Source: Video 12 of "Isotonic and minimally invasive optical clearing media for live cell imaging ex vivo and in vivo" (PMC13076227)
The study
The authors develop SeeDB-Live, a medium containing bovine serum albumin that is meant to reduce light scattering in living tissue by matching the refractive index outside the cells to that inside them. They test it on cultured cells, organoids, acute mouse brain slices and the mouse brain in vivo.

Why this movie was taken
It belongs to the calcium imaging tests in acute brain slices. It shows a 300-µm-thick olfactory bulb slice from a Thy1-GCaMP6f mouse (P5 according to the caption), in which mitral/tufted cells express the calcium sensor GCaMP6f (shown in grey, brighter when calcium rises). Imaging is one-photon confocal, with a 25x objective, and no stimulus is mentioned. One panel; the caption gives depths of 70, 120 and 200 µm, and the depth is printed on the frames. The printed clock reads 0.000 s on the first frame and 64.008 s on the last; whether it runs on or restarts between depths is not stated. No scale bar is given. The caption does not name the medium; the text suggests SeeDB-Live, but this is not certain.

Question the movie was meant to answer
What cell structure and calcium signal, if any, can be seen with confocal microscopy at each depth in the slice?

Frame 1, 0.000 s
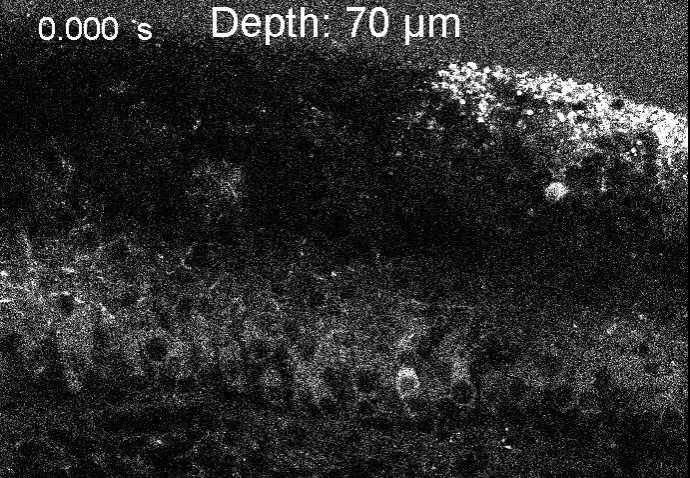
This olfactory bulb slice contains the bulb's output neurons, the mitral and tufted cells, which express GCaMP6f. In the intact bulb, sensory axons from the nose release glutamate onto their apical dendrites in glomeruli; their lateral dendrites run through the external plexiform layer and meet inhibitory granule cells at dendrodendritic synapses. Spikes open voltage-gated calcium channels, and GCaMP6f brightens as it binds the incoming calcium. Slicing cuts the sensory axons off from the nose, so without a stimulus any activity should be spontaneous. The recording asks how deep such cells and signals can be resolved.

At 70 µm, the layers are recognisable. Dendrites and neuropil form a diffuse band, probably the external plexiform layer, and a row of cell bodies along its deep edge is probably the mitral cell layer, with the dimmer granule cell layer beyond. One mitral-like soma has a bright cytoplasmic ring around a dark nucleus, as expected for GCaMP6f kept out of the nucleus; its neighbours are dim, from lower calcium or lower expression. A faint patch nearer the surface may be a glomerulus. The intensely bright, granular rim could be damaged or autofluorescent tissue, and the filled round cell beneath it a tufted or unhealthy cell. One frame cannot separate resting brightness from activity.

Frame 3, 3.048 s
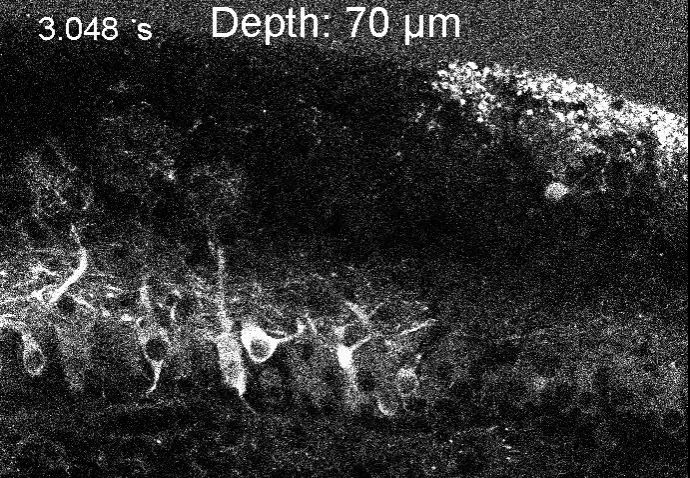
Neighbouring mitral cells have become active together without a stated stimulus, most likely in a burst of spontaneous firing. By 2.032 s, GCaMP6f had brightened in one thick apical dendrite, a glomerulus-like patch nearby and a cell farther along the row. A second later, several more somata had joined, along with their apical and lateral dendrites and, in some, a thin process from the soma's base that is probably the axon. This whole-cell signal fits spikes travelling back into the dendrites. One lit apical dendrite points to the faint patch noted earlier, supporting its identity as a glomerulus.

In other work, mitral cells sharing a glomerulus are coupled by gap junctions and glutamate spillover. That could recruit them here, though several glomeruli may be involved, and one-second sampling cannot show who drives whom. The row's far half stays quiet, so the event is local. The granular rim and round cell hardly change, consistent with unhealthy or autofluorescent tissue.

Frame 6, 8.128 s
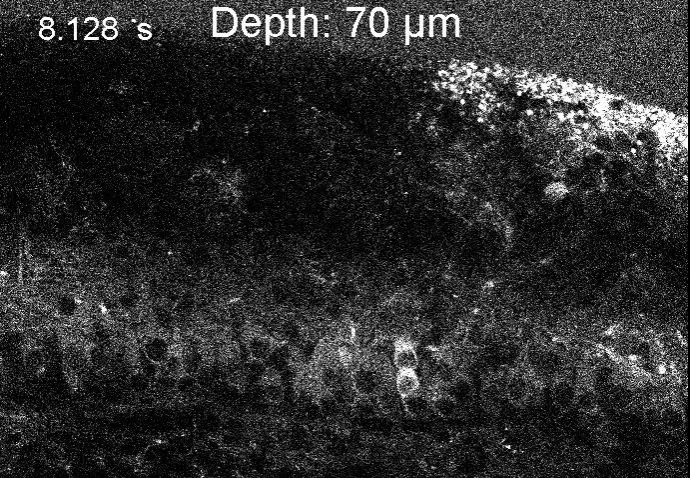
The mitral cells' spontaneous activity breaks into successive bursts in different subsets of cells. By 5.080 s most of the bright somata have faded, as expected for GCaMP6f, whose signal usually decays within about a second once firing stops. Meanwhile a neighbouring cluster lights up with a thick branching dendrite, leading toward another glomerulus-like patch, and with many lateral dendrites in the external plexiform layer. At 6.096 s a mid-row soma that had dimmed is bright again, so it probably fired a second burst, and a deeper neighbour joins. By 8.128 s most cells are dim, while two adjacent somata show bright cytoplasm around dark nuclei.

The row's far half, quiet earlier, now has active dendrites, so the activity is less local than it first seemed. The shifting membership could reflect separate glomerular groups taking turns, with granule cell inhibition perhaps helping to end bursts, but neither can be tested here. The rim and round cell remain nearly constant.

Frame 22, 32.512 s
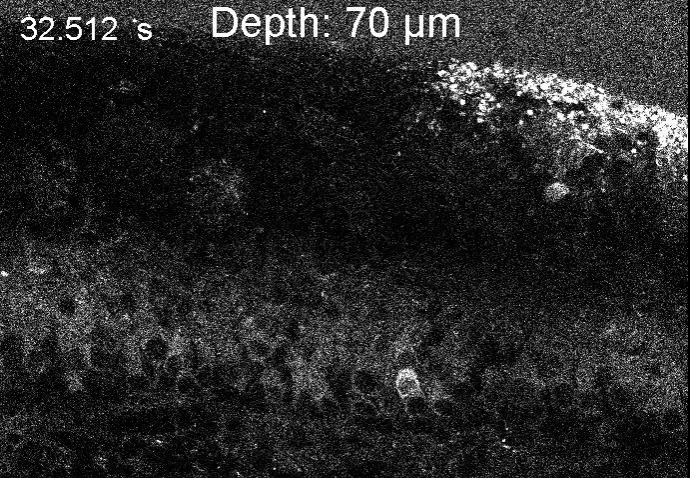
The mitral cells shift from clustered bursts to sparse, mostly single-cell activity, in which one cell fires again and again. The deep-lying soma that had brightened at 6.096 s and dimmed by 8.128 s lights up again with its thick apical dendrite from 9.144 to 12.192 s, probably in sustained spiking. It fades by 15.240 s, then bursts once more at 29.464 and 30.480 s, while most of the row stays dim. Shared glomerular drive is therefore not recruiting the whole local group each time; this neuron may be more excitable than its neighbours.

Other cells join briefly and alone. A short dendrite at the end opposite the granular rim brightens at 17.272–18.288 s. One far-half soma and its proximal dendrite light up at 24.384 s and are dim by 27.432 s.

A mid-row soma beside the deep cell keeps its cytoplasmic ring throughout, weakening and brightening again. It probably combines higher resting calcium or expression with occasional firing. The faint glomerulus-like patch also persists, so part of its signal is baseline.

The lull could reflect lower network excitability, for example from granule cell inhibition, or simply irregular spontaneous timing.

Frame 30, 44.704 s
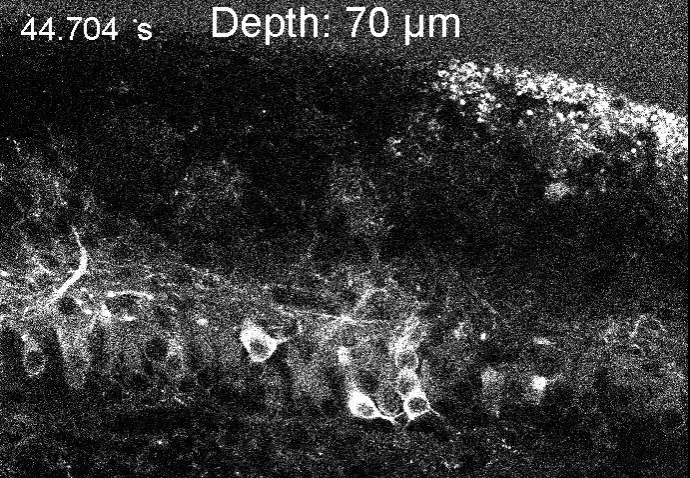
The mitral cells return from the lull to widespread spontaneous bursting, recruited from several places. Apart from a small mid-row process, they stay quiet until 38.608 s, when processes brighten at the end of the row beneath the granular rim. By 39.624 s a thick apical dendrite there carries strong GCaMP6f signal up to the rim, where neuropil brightens briefly. The rim therefore probably overlies some living glomerular tissue. A dendrite at the opposite end is also active, and by 41.656 s apical dendrites, partial somata and a glomerulus-like patch at that end are bright together with mid-row cells. A single wave sweeping along the row is therefore unlikely.

By 42.672 s the group beneath the rim has faded and mid-row dendrites are bright. By 44.704 s several somata are bright, some with thin basal processes, probably axons. One lights up below an already bright apical dendrite. Thin dendrites gain and lose calcium faster than somata, so this lag need not mean that the dendrite fired first.

The glomerulus-like patch above the mid-row cells, which glowed in the first episode at 5.080 s, lights up again. The same dendritic tufts were probably recruited twice, which favours shared glomerular excitation.

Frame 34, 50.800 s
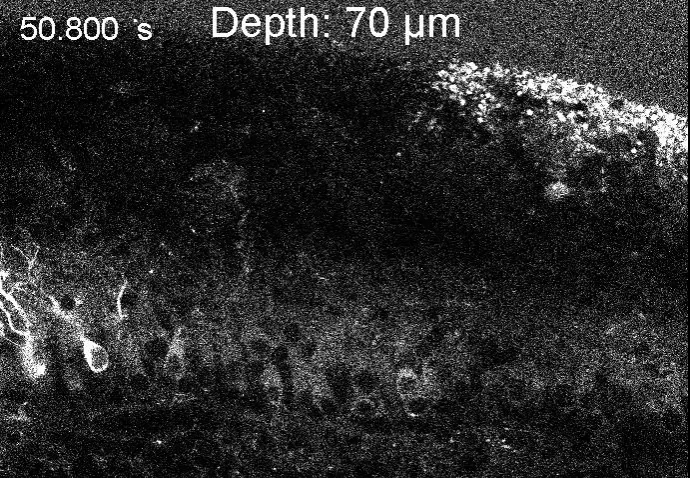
The mitral cells end this network episode in an overlapping series of bursts, with activity finally left at one end of the row. At 45.720 s the end opposite the granular rim, whose dendrites have been active since 41.656 s, adds several bright somata while mid-row cells stay active.

By 47.752 s most mid-row somata have dimmed, but their dendrites, the external plexiform layer and the glomerulus-like patches above are bright, including one not lit before. At least two groups of dendritic tufts are therefore active above the mid-row at once. A second later one mid-row soma is bright again, with its oblique apical dendrite and basal process. Dendrite-before-soma brightening fits glomerular excitation triggering a second burst, though faster dendritic calcium kinetics, or line-by-line scanning within a roughly one-second frame, could produce the same order.

By 50.800 s the mid-row is nearly silent while two end cells and their dendrites stay bright. Local glomerular drive probably outlasts the wider episode there; whether granule cell inhibition or fading excitation silenced the rest cannot be told.

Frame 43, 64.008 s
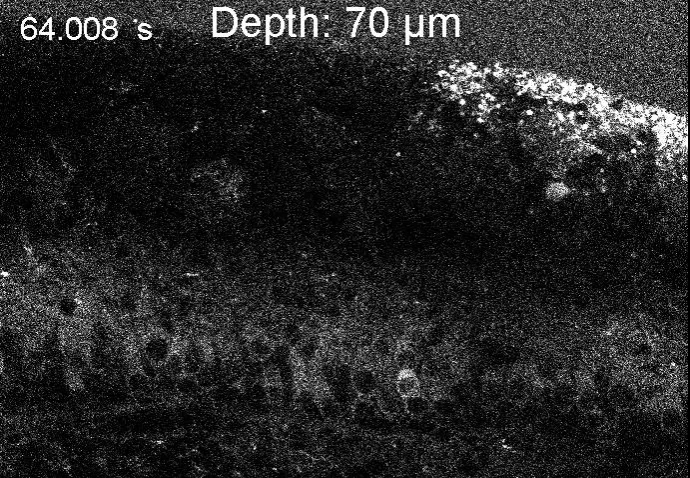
The mitral cells have fallen back into a quiet state, so this plane has now shown two multicellular episodes separated by a lull. The two end cells and their dendrites are still bright at 51.816 s but near baseline by 53.848 s, so their firing probably stopped in that gap. Most of the row then stays quiet, with dark nuclei or unlabelled cells standing out against the diffuse GCaMP6f of the neuropil.

The mid-row ringed soma is the exception. It brightens as the end cells finish and fluctuates modestly to 64.008 s without recruiting visible neighbours, which fits occasional firing on a raised baseline.

In other work, the neonatal bulb generates spontaneous mitral cell activity without sensory input, even when isolated. From about P3 it forms glomerulus-specific patches, arises from glutamate passed between dendrites, and helps prune each cell to one primary dendrite [PMC11873734]. These P5 episodes, with their separate local groups, could be that activity, but pruning is not visible here.

The clock has reached its final value at 70 µm, so it probably restarts at each depth.

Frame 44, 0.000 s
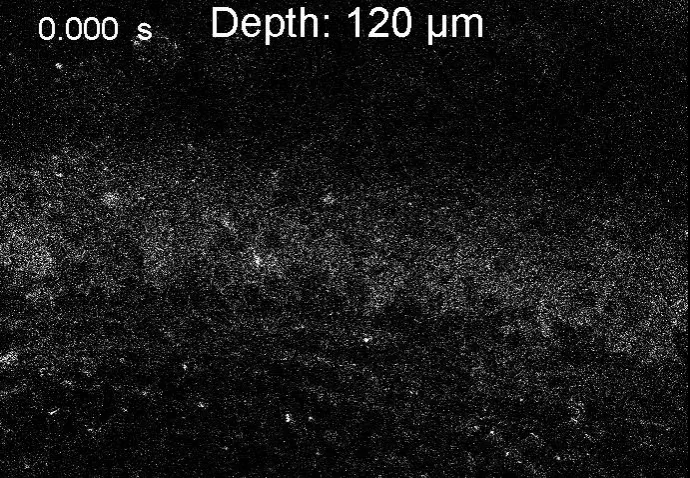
The recording has moved to a deeper set of mitral/tufted cells, at 120 µm, and the clock has restarted, confirming the earlier guess. The differences from 70 µm therefore reflect another tissue plane and another time, not a change in the same cells.

The GCaMP6f-containing neuropil still forms a diffuse band, probably the external plexiform layer with the mitral cell layer near its deep edge. Beyond it lies dimmer tissue, probably the granule cell layer, where small bright spots and short segments could be mitral/tufted axons. No soma or apical dendrite stands out clearly, so these neurons are probably near resting calcium, as in the earlier lulls. Scattering of light by the overlying tissue could also hide their outlines.

The granular rim and filled round cell are absent. That fits damage confined near the cut face, but they may lie outside this field or be too dim here. Only later bursts can show whether single cells are resolvable at this depth.

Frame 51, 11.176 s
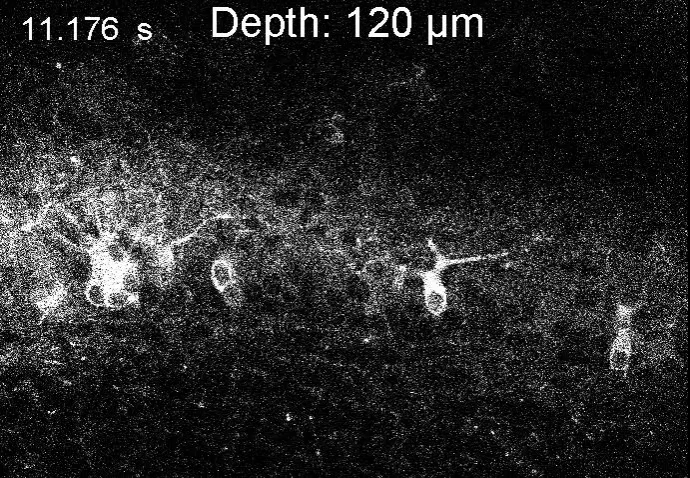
The mitral/tufted cells at this depth pass from near silence into a spontaneous network episode that recruits successive local groups. They stay quiet through 3.048 s; at 5.080 s GCaMP6f brightens in a small mid-row spot and nearby thin dendrites. By 8.128 s several somata, the external plexiform layer and short deep processes, probably axons, are brighter. A second later two mid-row cells with thick dendrites stand out, and a cluster at one end of the row has joined.

By 11.176 s that cluster has faded beside a newly bright neighbour, one mid-row cell persists, and a group toward the opposite end, dim two seconds earlier, is intensely active with its dendrites. Such local synchrony fits shared glomerular excitation, and small patches toward the surface may be dendritic tufts, but their connections are not traceable.

Cytoplasmic rings and dendrites are now resolvable, so low calcium, more than scattering, explains the earlier faintness.

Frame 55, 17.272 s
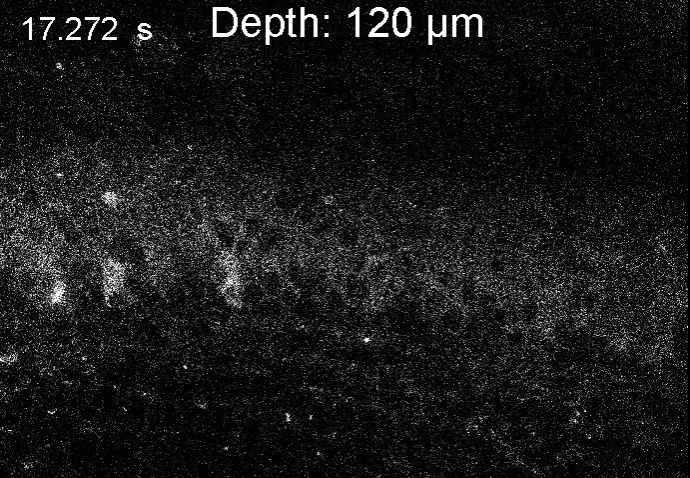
The mitral/tufted cells wind down this episode one by one, each stopping on its own schedule. At 12.192 s the cell nearest the far end has almost faded and the most active cluster is dimming. An adjacent cell, whose upper process was already bright at 11.176 s, now brightens along its soma. That fits excitation arriving through the dendrite, though faster dendritic calcium would look the same. The mid-row cell with the forked dendrite stays bright until then and is a faint ring by 14.224 s, consistent with GCaMP6f decay once firing stops. Cells at the opposite end hold nearly full signal to about 15 s, so they probably keep firing, and fade only over the next several seconds.

Some cells reactivate late: a mid-row site flashes at 12.192 s, dims and brightens again at 15.240 s, and at 17.272 s a cell just deep to a fading ringed one is bright, with dendrites above it. Neither draws in a visible group, so shared excitation is probably weakening, perhaps with granule cell inhibition.

The diffuse external plexiform signal drops between 15.240 and 17.272 s, so part of that glow was calcium in active, unresolved dendrites. A small round body above the cluster, perhaps a tufted cell or a dendrite in cross-section, brightens and fades slowly.

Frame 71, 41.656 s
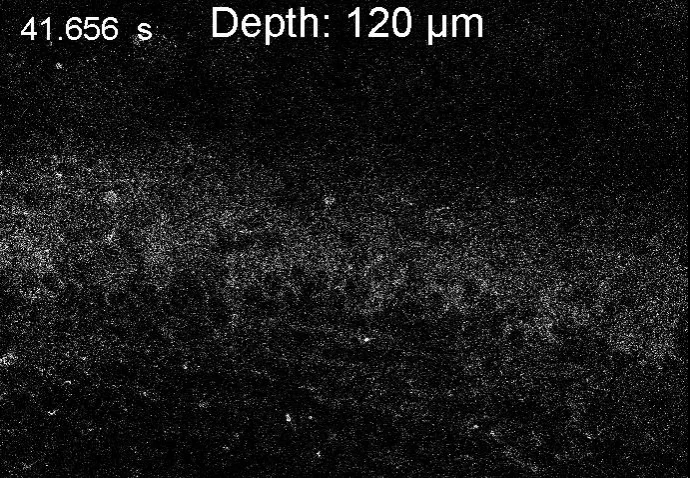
The mitral/tufted cells enter a long lull, broken by single-site flickers and one mitral cell's isolated activation. By 21.336 s the three cells that were still bright have returned to baseline, so their firing has probably stopped. Through 33.528 s the row is nearly silent, except that the mid-row spot which lit first in the episode flickers between 27.432 and 32.512 s.

At 36.576 s GCaMP6f brightens in two compact mid-row spots, probably dendrites crossing the plane. At 38.608 s a short process at the deep edge of the row lights up. By 39.624 s a mitral-like cell is traced in calcium above it: a single apical dendrite rises from the row and ends in a round tuft, a glomerulus that had glowed faintly at 8.128 s. All are back at baseline by 41.656 s. The dendrite and tuft are what a mitral cell serving one glomerulus should show, although its soma is not clear in this plane. Faint dendrites elsewhere brighten at the same time, but no group of somata joins, so tuft excitation reached here without starting an episode.

The small round body dims but persists, with a short process beneath it active from 35.560 s, fitting a tufted cell or a passing dendrite. Bright points in the deep layer hardly change, so they report no detectable activity even if they are axons.

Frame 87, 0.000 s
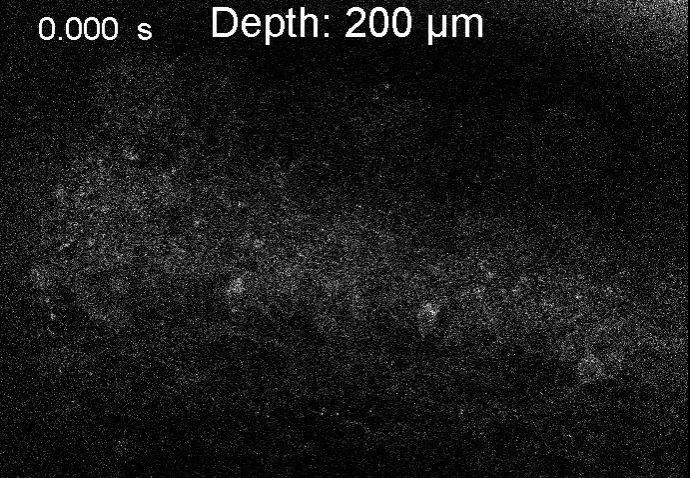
The mitral/tufted cells at 120 µm leave a lull of more than half a minute for a second network episode, so both planes have shown widespread bursting that recurs after tens of seconds. After small flickers they stay quiet through 53.848 s. A few thin lateral dendrites brighten at 54.864 s, and by 56.896–57.912 s scattered mid-row dendrites and partial somata follow. Several somata are bright at 59.944 s. At 60.960 s a tight group is intensely active, with bright cytoplasm around dark nuclei, thick dendrites and a thin basal process, probably an axon. It includes the site of the forked-dendrite cell from the first episode, so at least some cells were probably recruited twice. By 62.992 s it is near baseline and activity has moved to cells nearer the end of the row, one with an oblique apical dendrite; by 64.008 s those are fading too. The episode lasts about ten seconds. Shared glomerular excitation could drive each group; recovery from inhibition or synaptic depression may set the pause.

The recording then moves to 200 µm, another cell population. Diffuse neuropil persists, and a few compact, soma-sized signals lie near its deep edge, probably mitral cells with raised calcium or expression. Their outlines are soft, from low calcium or light scattering.

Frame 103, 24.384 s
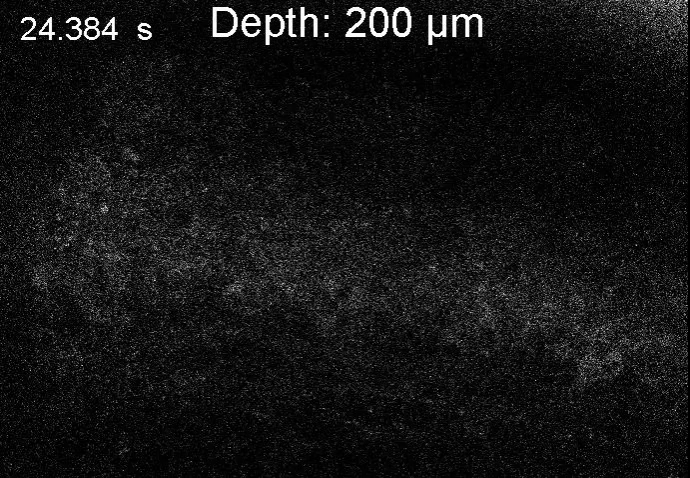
Single mitral/tufted cells at 200 µm fire at different moments while most of the row is quiet. In the first three seconds four somata take turns: one mid-row soma is bright only at 0.000 s, another peaks at 2.032 s, a third farther along fires at 2.032–3.048 s, and one at the end opposite the ringed pair brightens at 3.048 s. All are near background by about 6 s. The neuropil dims over the same seconds and then stays level, so this is probably the tail of earlier activity more than bleaching.

Two cells then fire again. At 15.240 s the end cell lights up with a faint apical process, for one frame. The first mid-row soma rises from about 14 s, stays up to 20.320 s and is lost by 23.368 s. Such reversals mean their first brightness was activity, not just high expression. No neighbouring group joins, so shared glomerular excitation probably stayed too weak to start an episode.

Two adjacent cells at one end keep weak cytoplasmic rings around dark nuclei, probably resting GCaMP6f. Somata and slow calcium changes are therefore still detectable here, but dendrites are barely traceable; quiet cells and scattering could both contribute.

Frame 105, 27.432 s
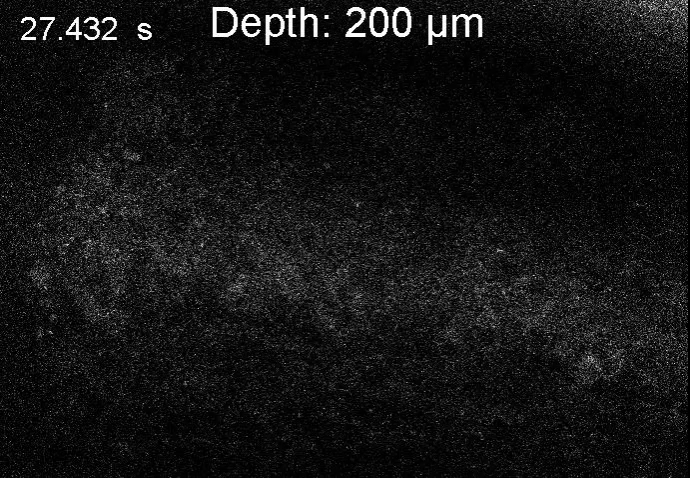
The mitral/tufted cells at 200 µm stay in their lull, with no somatic burst or group recruitment visible up to 27.432 s. The two adjacent end cells keep their weak GCaMP6f signal. One looks slightly more compact and brighter at 27.432 s, but the change is no larger than the frame-to-frame noise, so it is not evidence of firing. A faint soma-sized patch along the deep edge of the mid-row neuropil also persists, at times with a short oblique extension that could be a proximal dendrite. Its steadiness fits resting GCaMP6f in a quiet cell better than a burst, whose signal should fade within a second or so.

Lulls of this length occurred at both shallower depths, so the silence is probably a pause between episodes and need not mean that deeper cells are less healthy. Small or single-spike calcium rises could still be hidden by the weak signal at this depth.

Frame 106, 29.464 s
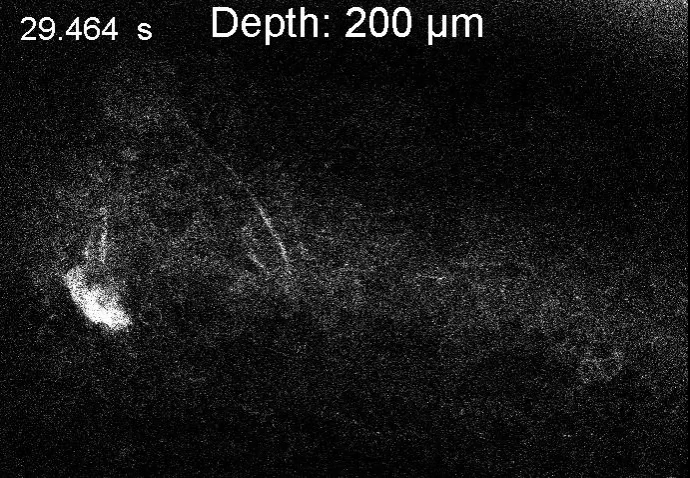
The mitral/tufted cells at 200 µm break their lull with a strong local burst, probably the start of a network episode like those at the shallower depths. Within about two seconds, GCaMP6f goes from background to intense brightness in a compact group at the end of the row opposite the two weakly ringed cells. The signal is larger than one of those ringed somata, so it probably comes from two or more adjoining cells, though their borders and nuclei merge. Two thin processes above it, probably dendrites, light up too.

Separately, a mid-row neuron brightens along a long, straight apical dendrite that runs obliquely toward the surface and faint neuropil there, perhaps a glomerulus; shorter processes beside it also appear. Its soma is not clearly bright and may lie out of plane. Shared glomerular excitation could link the two sites, but no connection is visible.

The ringed cells stay weak, so recruitment is still partial. Dendrites can be traced here once active, so low calcium explains much of their earlier faintness.

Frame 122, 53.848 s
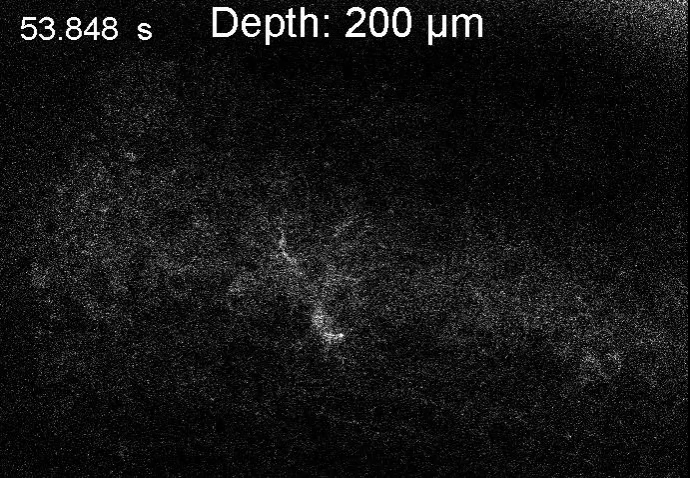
The mitral/tufted cells at 200 µm let their burst die out after recruiting a few more cells, fall silent, and then produce local events at two separate sites. At 33.528 s the end group is dimmer but still bright, too long for GCaMP6f decay alone, so its cells probably kept firing or fired again. The long mid-row dendrite has faded. A soma farther along the row, one of those active in the first seconds, is bright at 32.512–33.528 s, and a mid-row cell with a bright dendrite base follows at 33.528–35.560 s. The mid-row one coincides with the faint patch noted earlier, so that steady signal was probably resting GCaMP6f in a cell able to fire.

By 36.576 s nearly all are close to baseline, and the row looks quiet through 48.768 s. The episode was therefore smaller than those at shallower depths, though missed bursts and weaker signal may exaggerate this.

At 50.800 s one of the two ringed cells brightens along one side with a short oblique process, probably its dendrite, and is dimming again at 51.816 s. Its weak ring therefore belongs to a living cell that can fire. At 53.848 s a deep-edge mid-row cell brightens along one side, with a branching process above it, while the ringed pair is back at rest. These look like separate local firing events.

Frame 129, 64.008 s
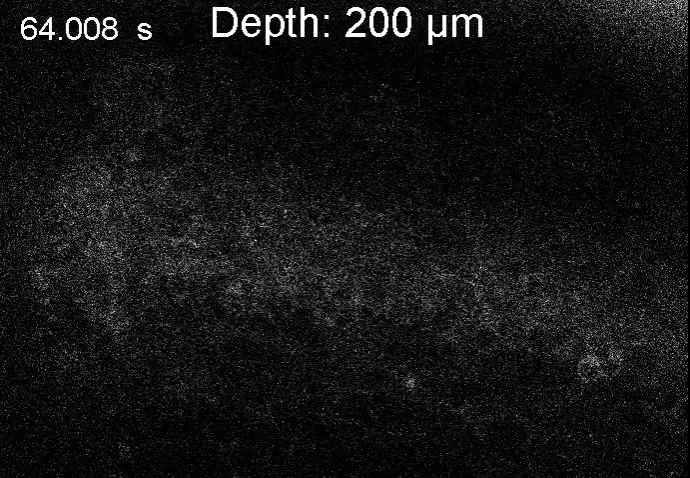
The mitral/tufted cells end the 200 µm recording with sparse firing, one cell after another, so the event at 53.848 s did not grow into another widespread episode. That mid-row cell's branching process largely fades within a second, while its body-like signal becomes dimmer and broader and lingers faintly to about 57.912 s. Thin dendrites clear calcium faster than somata because they have more membrane per volume, which fits this order.

By 56.896 s a soma farther along the row lights up, with bright cytoplasm around a darker nucleus. It is the same soma that was bright at 0.000 s and again around 15–20 s, so one cell has fired on its own at least three times in a minute. It stays visible at 60.960 s and has nearly gone by 62.992 s, so it probably fired for several seconds. Its neighbours do not join; shared glomerular excitation was probably too weak to recruit them.

A small spot then appears deep to the row and is clearer at 64.008 s, perhaps an active axon or process crossing the plane. The ringed cell that flashed at 50.800 s stays at rest beside its partner. Single-cell calcium events thus remain detectable at 200 µm, though weak ones could be missed.

